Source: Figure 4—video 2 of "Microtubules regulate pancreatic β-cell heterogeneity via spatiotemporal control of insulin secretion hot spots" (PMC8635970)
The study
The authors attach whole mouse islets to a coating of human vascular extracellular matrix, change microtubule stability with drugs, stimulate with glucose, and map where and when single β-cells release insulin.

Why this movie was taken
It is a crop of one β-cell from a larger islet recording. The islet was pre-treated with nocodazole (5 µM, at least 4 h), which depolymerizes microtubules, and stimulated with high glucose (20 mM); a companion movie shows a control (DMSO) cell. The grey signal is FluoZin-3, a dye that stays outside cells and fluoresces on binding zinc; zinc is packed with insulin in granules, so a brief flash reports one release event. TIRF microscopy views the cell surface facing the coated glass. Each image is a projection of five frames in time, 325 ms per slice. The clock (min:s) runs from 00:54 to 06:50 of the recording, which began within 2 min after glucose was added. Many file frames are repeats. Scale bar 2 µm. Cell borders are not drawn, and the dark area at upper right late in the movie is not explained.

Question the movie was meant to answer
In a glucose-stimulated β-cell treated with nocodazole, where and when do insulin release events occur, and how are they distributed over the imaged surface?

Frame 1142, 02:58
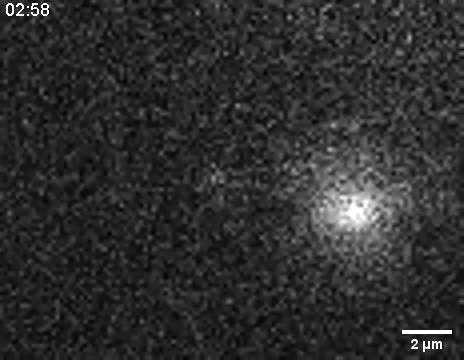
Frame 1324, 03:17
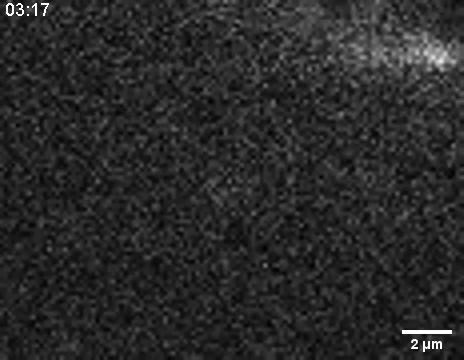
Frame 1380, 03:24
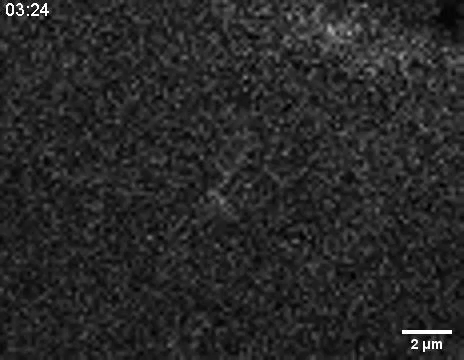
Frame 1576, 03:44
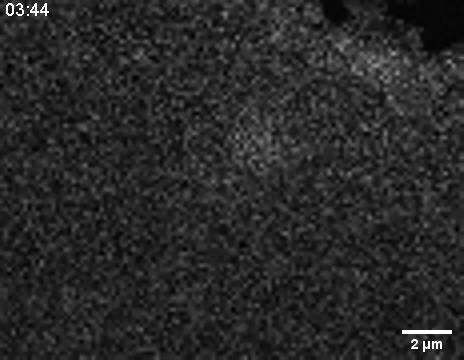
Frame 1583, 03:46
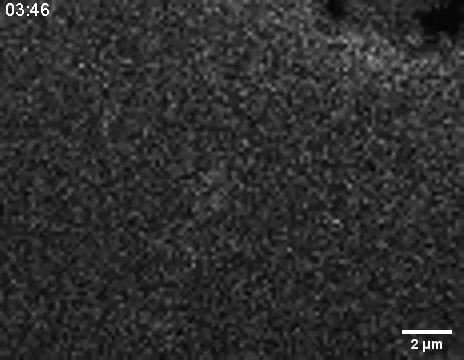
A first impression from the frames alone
A point of zinc signal turns on at about 02:49 without a release flare and then lasts for minutes. Frames and notes: almost every flare is gone by the next image, but this spot appears from about 02:49 with no flare at its onset, stays under to about 1 µm wide, and is still detectable late in the movie. It is visible at 02:56, 02:58, 03:06, 03:17, 03:24 and 03:46. Known biology: β-cell granules can open a narrow or transient pore, and membrane is retrieved near fusion sites; extracellular dye can enter an open granule or a newly retrieved vesicle. Inference: because no burst preceded it, a leftover core from full fusion is not the only reading. A granule with a stalled narrow pore could admit dye and light its retained zinc-insulin core from inside. A retrieved vesicle carrying dye and zinc, or a fixed pocket of trapped zinc, would also persist. The onset flare could have been missed between images.

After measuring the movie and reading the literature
Lingering zinc spot follows a flash after all
In one drug-treated insulin cell, a faint lasting spot that seemed to switch on quietly really appears right after a bright release flash, which fell in an image the first viewing skipped and which the paper itself prints.

β-cells release insulin together with zinc, and an extracellular dye turns each release into a brief flash. The first reader saw a small spot come on at about 02:49 with no flash and last for minutes, and proposed a granule with a stalled narrow pore.

What I could not do: see the onset image, which is not among the decoded frames, or see raw undifferenced frames. The onset flare rests on the paper's figure and timing.

The lasting spot is real in this one cell. Local excess was zero just before (-0.1±1.0 grey levels), 21 just after, and 8-15 afterwards, well above field noise. The site was faintly raised earlier, at 52-110 s, and then faded. A neighbour 0.9 µm away rose across the 01:55 flare and also lasted.

The absence of a flash is contradicted. Seven of seven printed event times that fall in kept images match visible flares. A further printed event, a large cluster-5 flare at 166.4 s, falls at file frames 1054-1056, between decoded frames 1051 and 1057. Its printed centre lies about 0.2 µm from the spot, with a reading error of up to 0.3 µm. Two things do not help: no flare carries over into frame 1057, although the 01:55 flare did carry over into its next image, and the dimness of frame 1057 was not reproduced after four other flares.

The display also matters. Each image is the difference from the previous one, with the maximum of five kept. Steady light is cancelled, so a lasting spot means more noise from locally brighter signal, or flicker. Aperture fluctuation exceeds controls at both spots, but single-pixel variation does not, so this is unresolved.

The best account is residue left at a busy release site: an undissolved core, a retained or retrieved granule, or zinc in a pocket. The movie cannot separate these. It is not routine: of 26 flares measured in the movie, 1 left a strong residue, 1 was marginal and 24 left none; the 166.4 s flare is the second strong case. None of the three other movies opened gave a clear repeat, and the control test did not land on the candidate spot.

The paper prints the onset flare; I found no discussion of lasting spots in what I read, but Figures 3, 5 and 6 and several supplements were not opened. Granules that stay after fusion are known in insulin-secreting cells with another reporter. What remains is a small new example with an untested cause.

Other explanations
1. Silent onset by a stalled narrow pore: contradicted as stated by the printed flare. A pore that narrowed AFTER the flare stays possible (~20%). 
2. Retrieved vesicle carrying dye and zinc: compatible with onset within about 2 s and sub-µm size; untested (~20%). 
3. Undissolved zinc-insulin core, or zinc/dye in a membrane or matrix pocket: compatible with minutes-long life and two adjacent spots; untested (~30%). 
4. Repeated tiny releases: cluster 5 has 14 printed events and a difference movie favours flicker; against, the spot is raised in 15-s medians, so near continuous (~15%). 
5. Static border or matrix feature, or a local change unrelated to release: a faint oblique streak crosses the site before onset and site A was slightly raised early; the sharp step is not explained (~15%). 
6. Noise or fixed dirt: rejected for the step, though fixed specks exist in other movies.

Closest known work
Nearest opened: PMC8635970 (source): same cell, same flare, same hot spot; lasting spots not discussed in what I read. 
PMC8083903 (opened, passages): INS-1 cells, VAMP2-pHluorin, 15% kiss-and-run and 5% kiss-and-stay of 150 events; same idea of a granule staying after fusion, but different reporter and cell, and no minutes-long zinc. 
PMC6557626 (opened, passages): restricted pores in about 40% of control events, cargo fluorescence raised for up to seconds BEFORE release; here the flare comes first. 
Abstract seen only: PMC11795275 (compound exocytosis in human β-cells), PMC5661106 (insulin-granule fusion pores). 
Left as new: two lasting, zinc-dye-associated spots after flares in one nocodazole-treated mouse β-cell; mechanism unknown.

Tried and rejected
Registering the crop in the whole-islet nocodazole movie to recover the skipped image: no convincing match (best 4 events; template score 0.28), so unused. Dimness of frame 1057 as a sign of a preceding flare: dropped, because frames after four other flares did not show it. First guess of a standard-deviation projection was replaced by the Methods' difference-and-max procedure. Black upper-right region: lies in the brightest part of the islet and fits detector saturation giving zero difference (inference), so it is no cell-free control. One control-movie script returned nothing; a shorter one ran but settled on a different site.

